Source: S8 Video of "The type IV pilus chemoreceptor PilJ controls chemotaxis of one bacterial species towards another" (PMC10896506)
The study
The authors delete or alter genes of Pil-Chp, a putative chemosensory system for pilus-based (twitching) motility in P. aeruginosa, and use plate assays, live imaging and single-cell tracking to test how the bacteria move in the presence of S. aureus or its secreted factors.

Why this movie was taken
It shows P. aeruginosa lacking pilK, which encodes the predicted methyltransferase for the putative pilus chemoreceptor PilJ, grown together with wild type S. aureus; it is one of two coculture movies of this mutant. Cells lie between a glass coverslip and an agarose pad. Single panel, phase contrast, 100x oil objective, no fluorescent marker. The paper's tracking detects P. aeruginosa as dark objects, and its schematics draw S. aureus as clustered cocci; nothing in the frames is labelled by species. The printed clock counts from 2 h after inoculation and runs about 4 h, on average about 68 s per movie frame (the caption says 1 s acquisition, every 40th frame shown). Scale bar 10 µm.

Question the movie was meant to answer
How do P. aeruginosa cells without pilK grow and move over time when S. aureus is nearby, and does their movement have any preferred direction?

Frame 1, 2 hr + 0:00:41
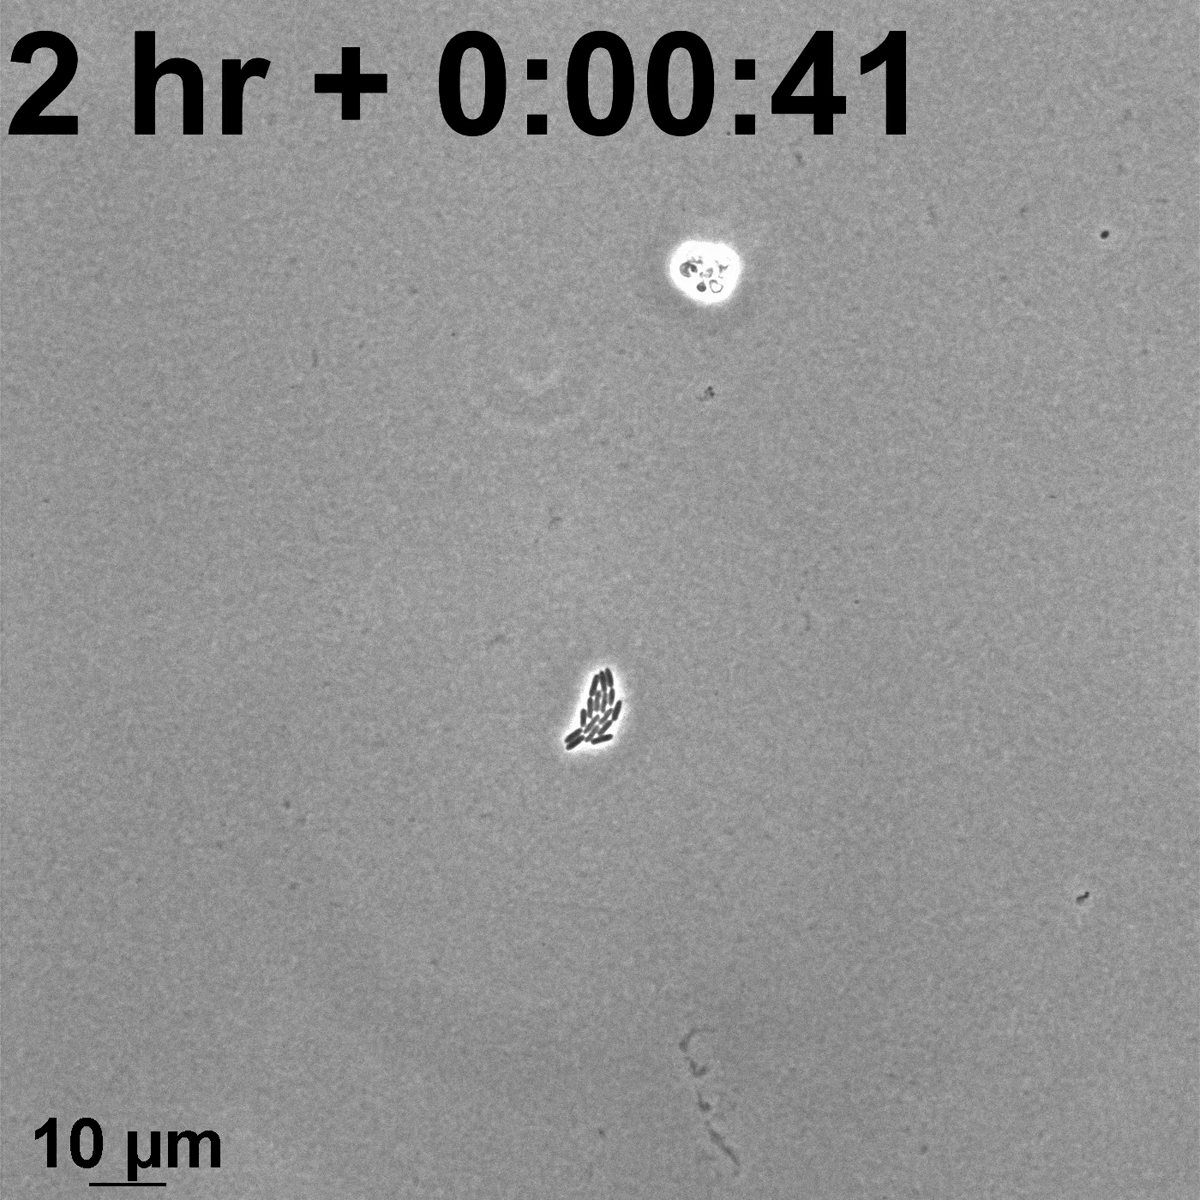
Two species share a thin space under agarose, where *P. aeruginosa* cannot swim freely and instead twitches: type IV pili extend from the cell poles, grip the surface and retract, dragging the rod along. In the current model, the receptor PilJ controls the kinase ChpA, which signals through PilG and PilH to tune pilus extension and retraction. By analogy with flagellar chemotaxis, PilK would methylate PilJ and the esterase ChpB would remove the methyl groups, resetting receptor sensitivity so that a cell can compare signal levels as it moves. Earlier coculture work showed wild-type *P. aeruginosa* leaving its groups and moving toward *S. aureus* in response to secreted factors. This movie asks what remains of that behaviour without PilK.

At this point the *pilK* mutant is a compact microcolony of roughly 15 to 18 dark rods, packed side by side, probably descendants of one or a few founders that stayed together after division. About 50 µm away sits a phase-bright cluster nearly 10 µm across, which I take to be *S. aureus*: its cocci pile up in several layers, so single cells are hard to resolve. No rod has left the group, and the species are not touching. Any *S. aureus* signal must diffuse across that gap, and one frame cannot show movement or direction.

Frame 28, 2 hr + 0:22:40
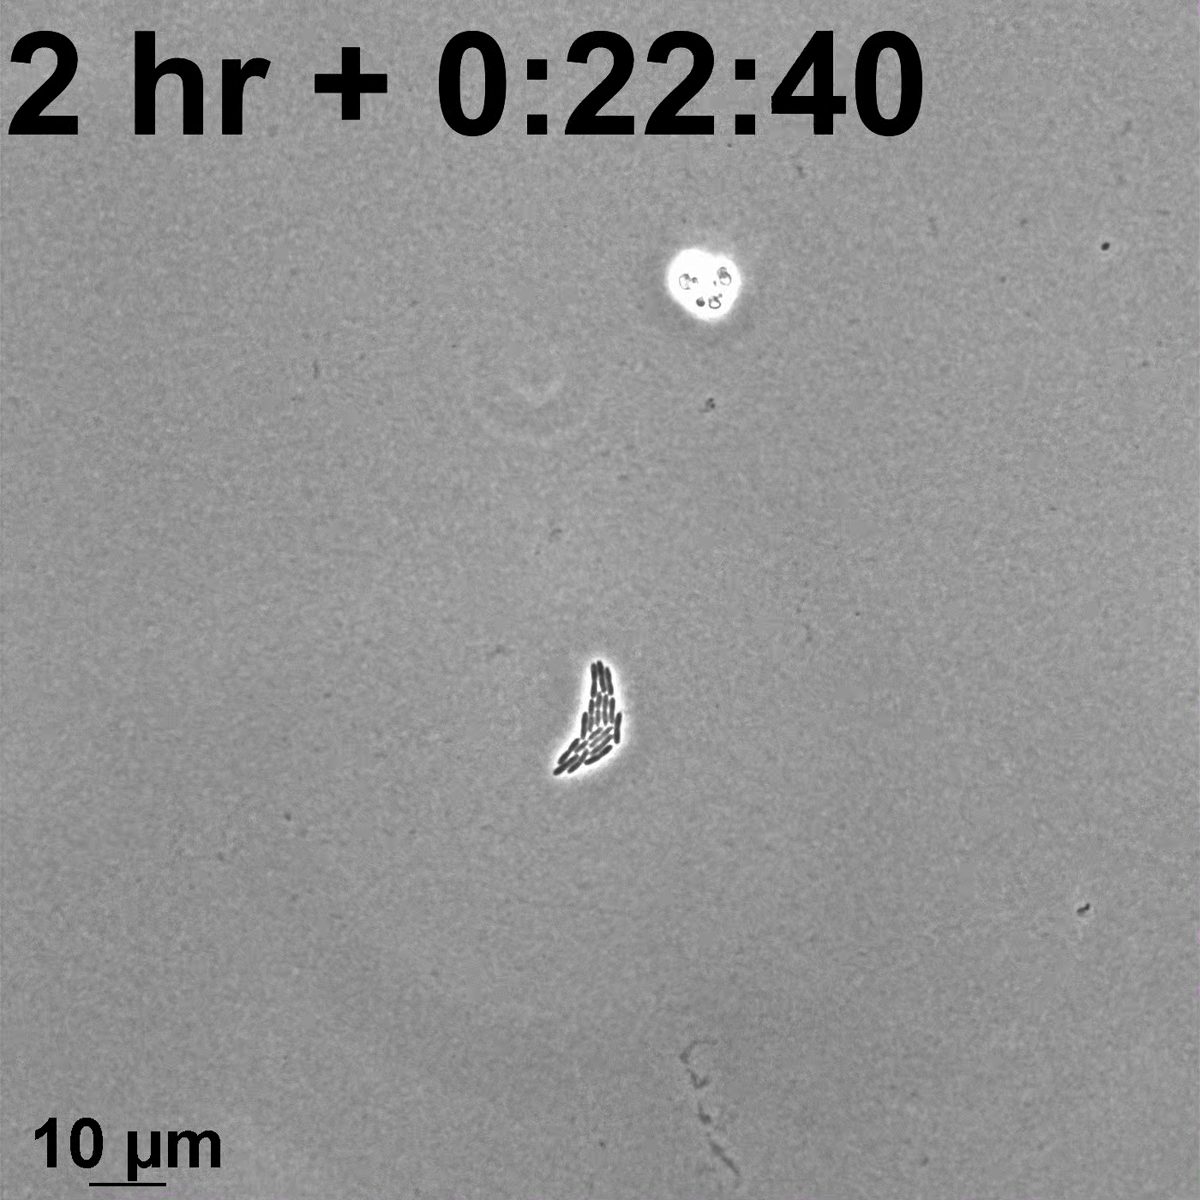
The *pilK* mutant is growing in place rather than exploring. Over 22 minutes its rods lengthen, and some probably divide. The microcolony stretches from roughly 11 to 15 µm while the rods stay side by side in a curved bundle. Allowing for a slight drift of the whole field, both ends advance by about 2 µm: one toward *S. aureus*, the other away. That symmetry fits rods elongating and pushing their neighbours along their shared axis, and gives no sign of attraction yet. The rods at the far end also realign, which growth pressure could explain, although brief pilus pulls inside the group cannot be excluded.

No rod has detached, so the mutant's directional response remains untested. Either the signal reaching the rods is still weak, or adhesion between them still outweighs pilus pulling; these frames cannot tell which. The *S. aureus* cluster widens only slightly while its internal pattern changes, as expected if cocci divide and pile up as well as spread outward.

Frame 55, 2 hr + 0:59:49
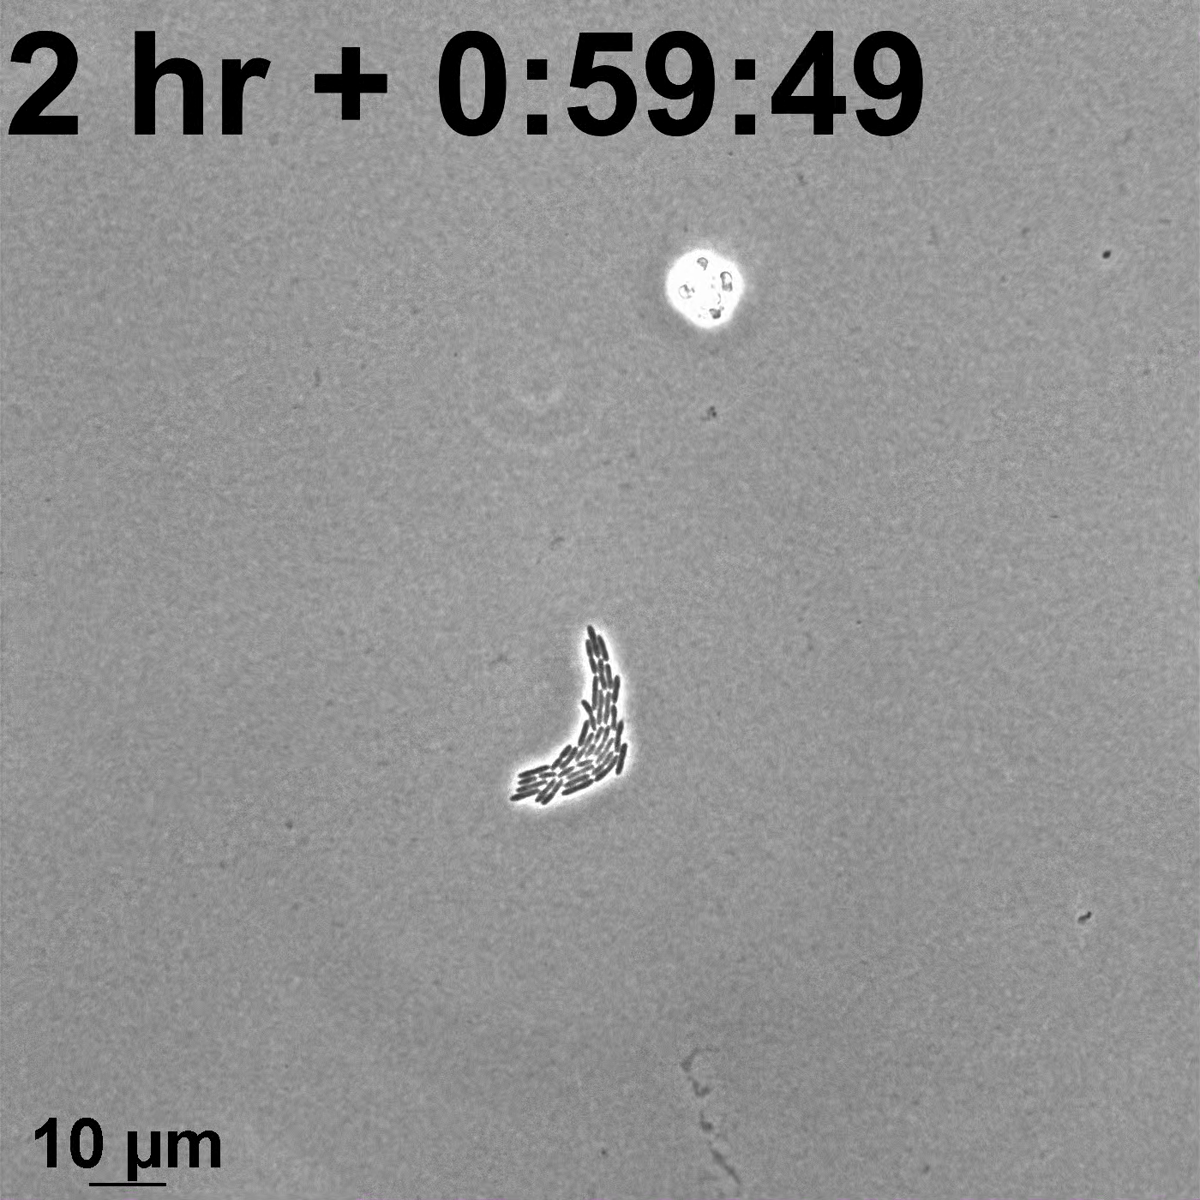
The *pilK* mutant is still expanding by growth, with no sign of twitching away. Its microcolony roughly doubles in area over 37 minutes, so most rods have probably divided about once, a plausible rate for well-fed *P. aeruginosa*. Corrected for drift, each end advances about 6 µm, and gradually, at well under 1 µm per minute. A pilus retraction can move a pole that far within seconds to minutes, so steady axial growth explains the advance better. The gap to *S. aureus* narrows to about 40 µm, but the opposite end moves away just as far, so this is not evidence of attraction.

The bundle also bends more sharply. Rods elongating against crowded, adherent neighbours probably buckle it, and a few now splay from its edges. They remain in contact, so none has begun exploring alone.

The *S. aureus* cluster widens only about 10% and becomes rounder; its cocci may also be piling upward, which would hide some of their growth.

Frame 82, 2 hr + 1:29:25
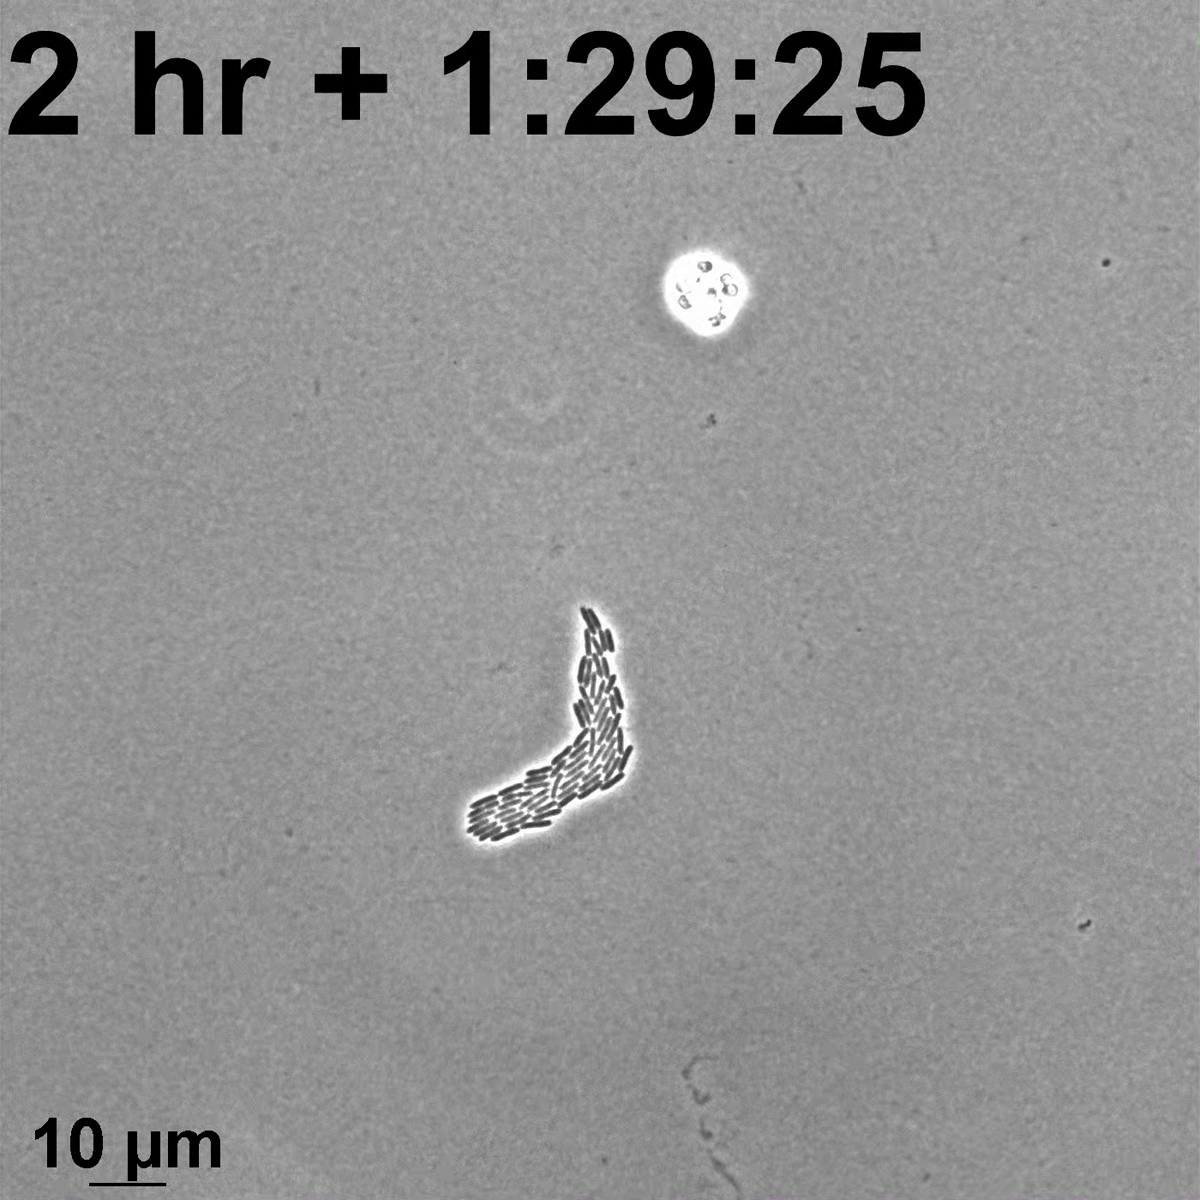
The *pilK* mutant is still expanding as one cohesive group, but the end facing *S. aureus* now moves back as well as forward, the first sign that pili may be pulling inside it. Corrected for drift, its leading rod gains about 1 µm by 1:15, then slips back about 1 µm by 1:20:41, level with its neighbours, while rods behind it change places and broaden the arm. The tip then advances about 3.5 µm in just over three minutes and stops again, with its leading rods tilted. Growth pushes outward, so the withdrawal fits pilus retraction better, although rods relaxing as their neighbours rearrange could contribute. The rods stay attached and the movement is not sustained.

The opposite end extends without slipping back, by about 6 to 7 µm in all, roughly twice as far. It forms a broad, well-aligned arm, as expected if dividing rods push along their shared axis. With the larger advance leading away from *S. aureus*, the colony as a whole still shows no attraction, though the gap closes slightly to just under 40 µm.

The *S. aureus* cluster widens by another 10% or so, and its changing internal pattern fits continued division and stacking of cocci.

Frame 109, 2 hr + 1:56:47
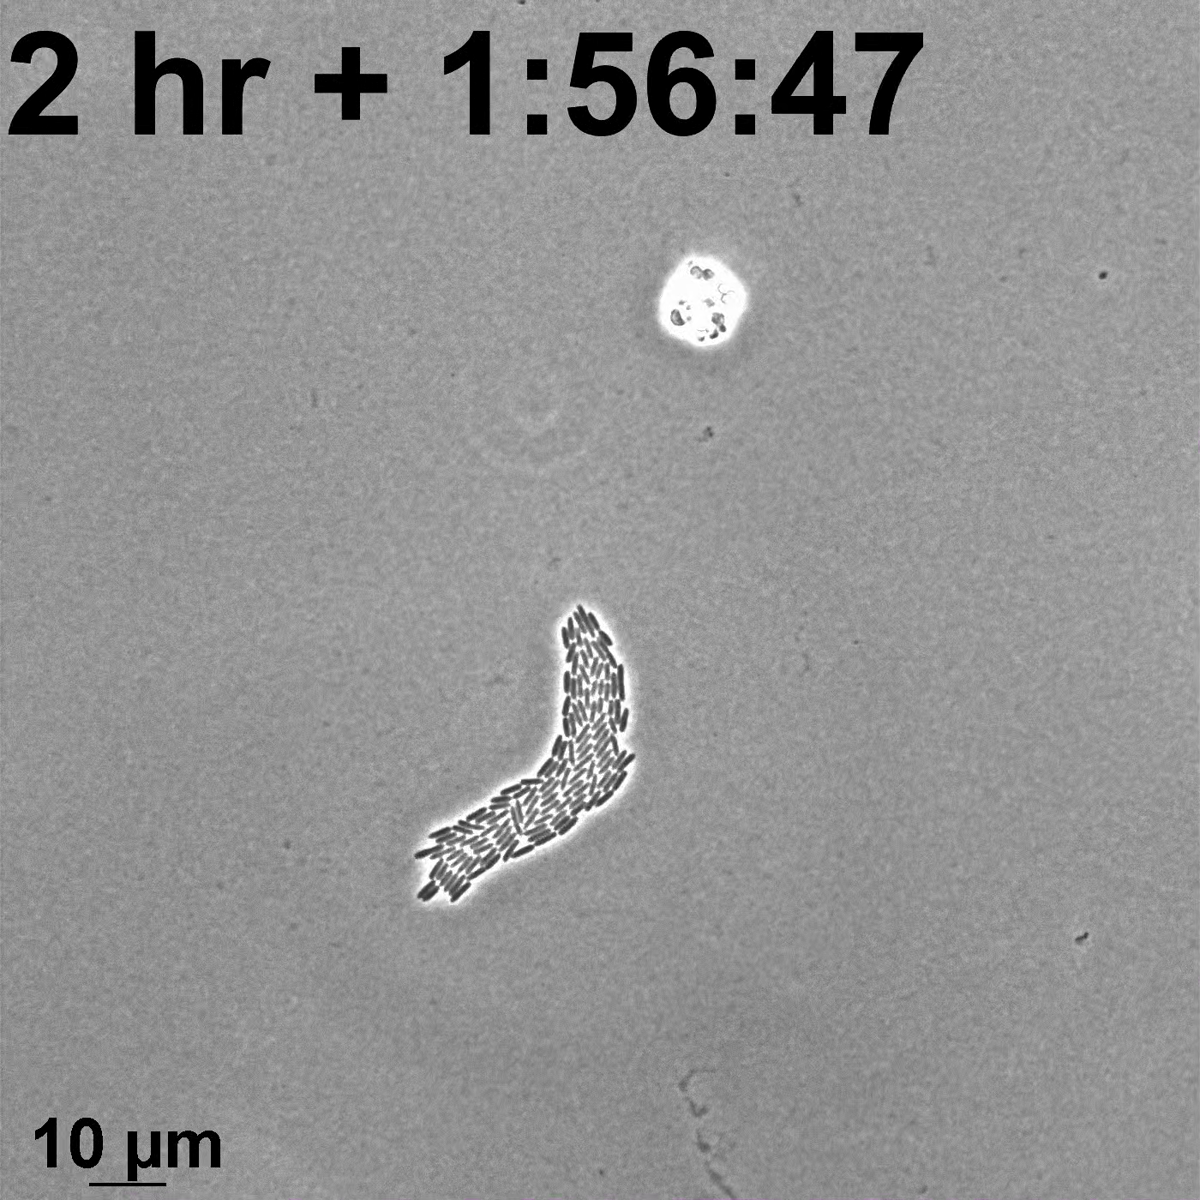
The *pilK* mutant is still growing as one connected group and sending no rods toward *S. aureus*. Its microcolony gains roughly 70% in area over 27 minutes, a doubling time near 35 minutes, unchanged from before. In the arm facing *S. aureus*, most of this growth now broadens the arm: rods fill in the narrow tip side by side, so it widens from about 5 to 8 µm while advancing only about 2 µm after drift correction. The gap stays near 37 µm.

The opposite end advances farther, about 9 µm, and more than half of that comes within four minutes. A tip rod juts out by about 2.5 µm in the 42 seconds before 1:43:39, several neighbours follow by 1:46:51, and the formerly smooth front frays into separate prongs. Growth at the colony's steady pace would carry this end well under 1 µm in 42 seconds, so pilus pulls by tip rods are the likelier cause, though growth pressure suddenly released as side-to-side contacts break cannot be excluded. The rods stay attached, and this movement leads away from *S. aureus*, so attraction remains unsupported.

The *S. aureus* cluster widens about 5%, with its stacked cocci still rearranging.

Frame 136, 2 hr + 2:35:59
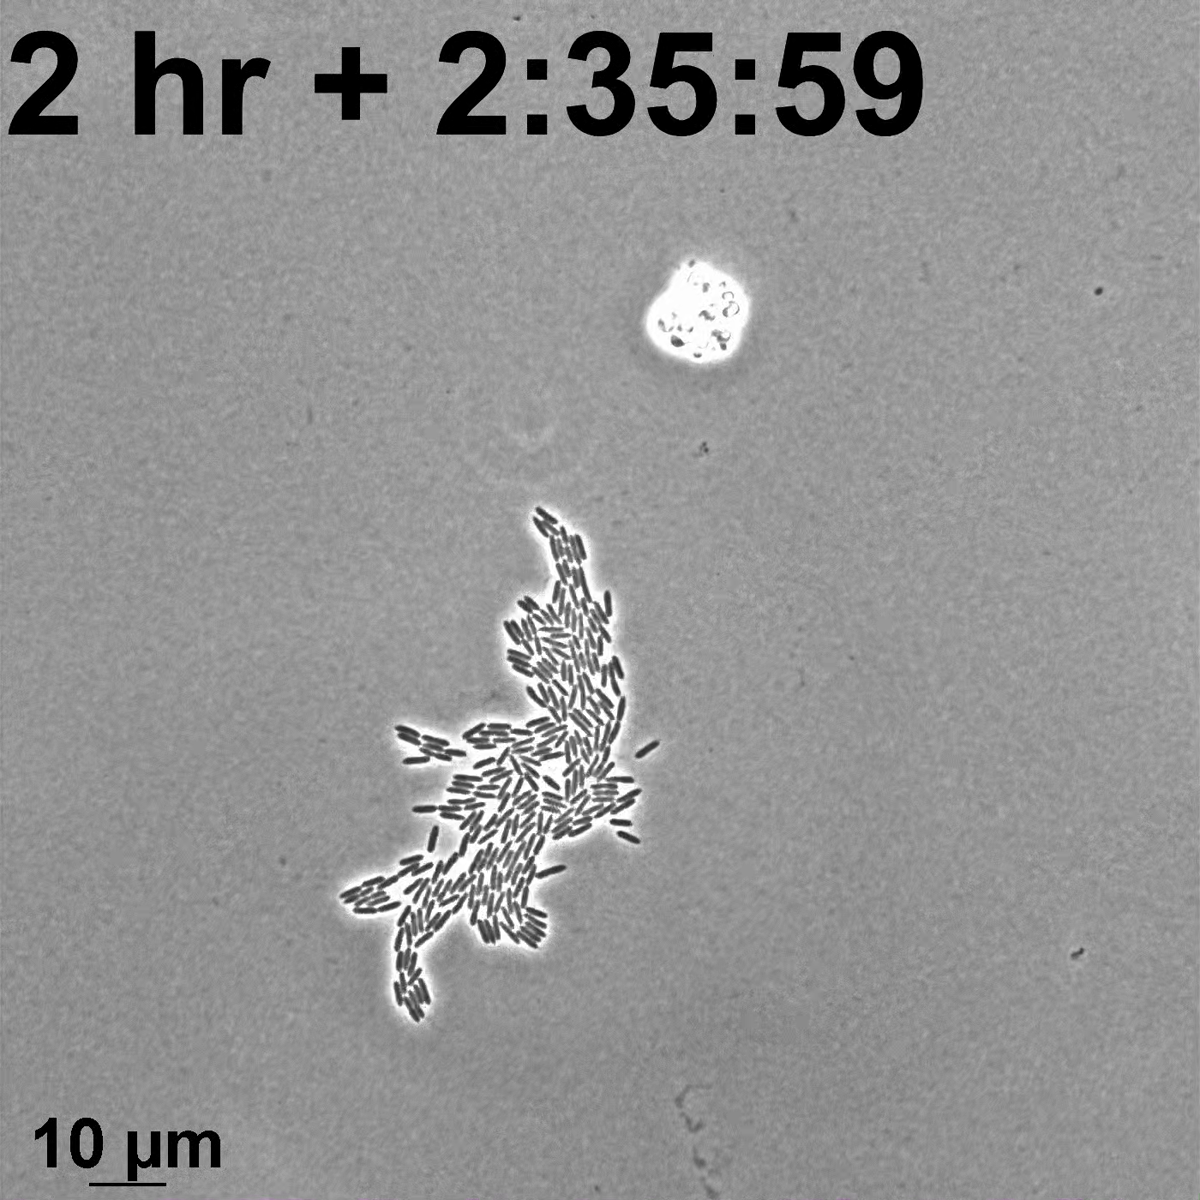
The *pilK* mutant is now breaking its tight packing, probably because type IV pili are adding traction to growth. For about 15 minutes the microcolony mostly grows as before. Then rods fan out from its outer bend, and after about 2:22 the edge rapidly frays into small rafts, with gaps opening inside. Growth pressure alone would not easily carry separated rods outward across the arm's axis, as happens here; a few, including one beside the outer bend, now lie clear of the group. The mutant therefore probably still has working pili and can loosen its contacts.

Rafts emerge on several sides, many facing away from *S. aureus*. Corrected for drift, the near tip advances about 15 µm, mostly in the last 13 minutes, and the far end about 14 µm. The gap shrinks to roughly 26 µm, but the near arm veers to one side of *S. aureus*. This looks like dispersal without clear attraction.

The *S. aureus* cluster widens about 15% and bulges unevenly as its cocci multiply.

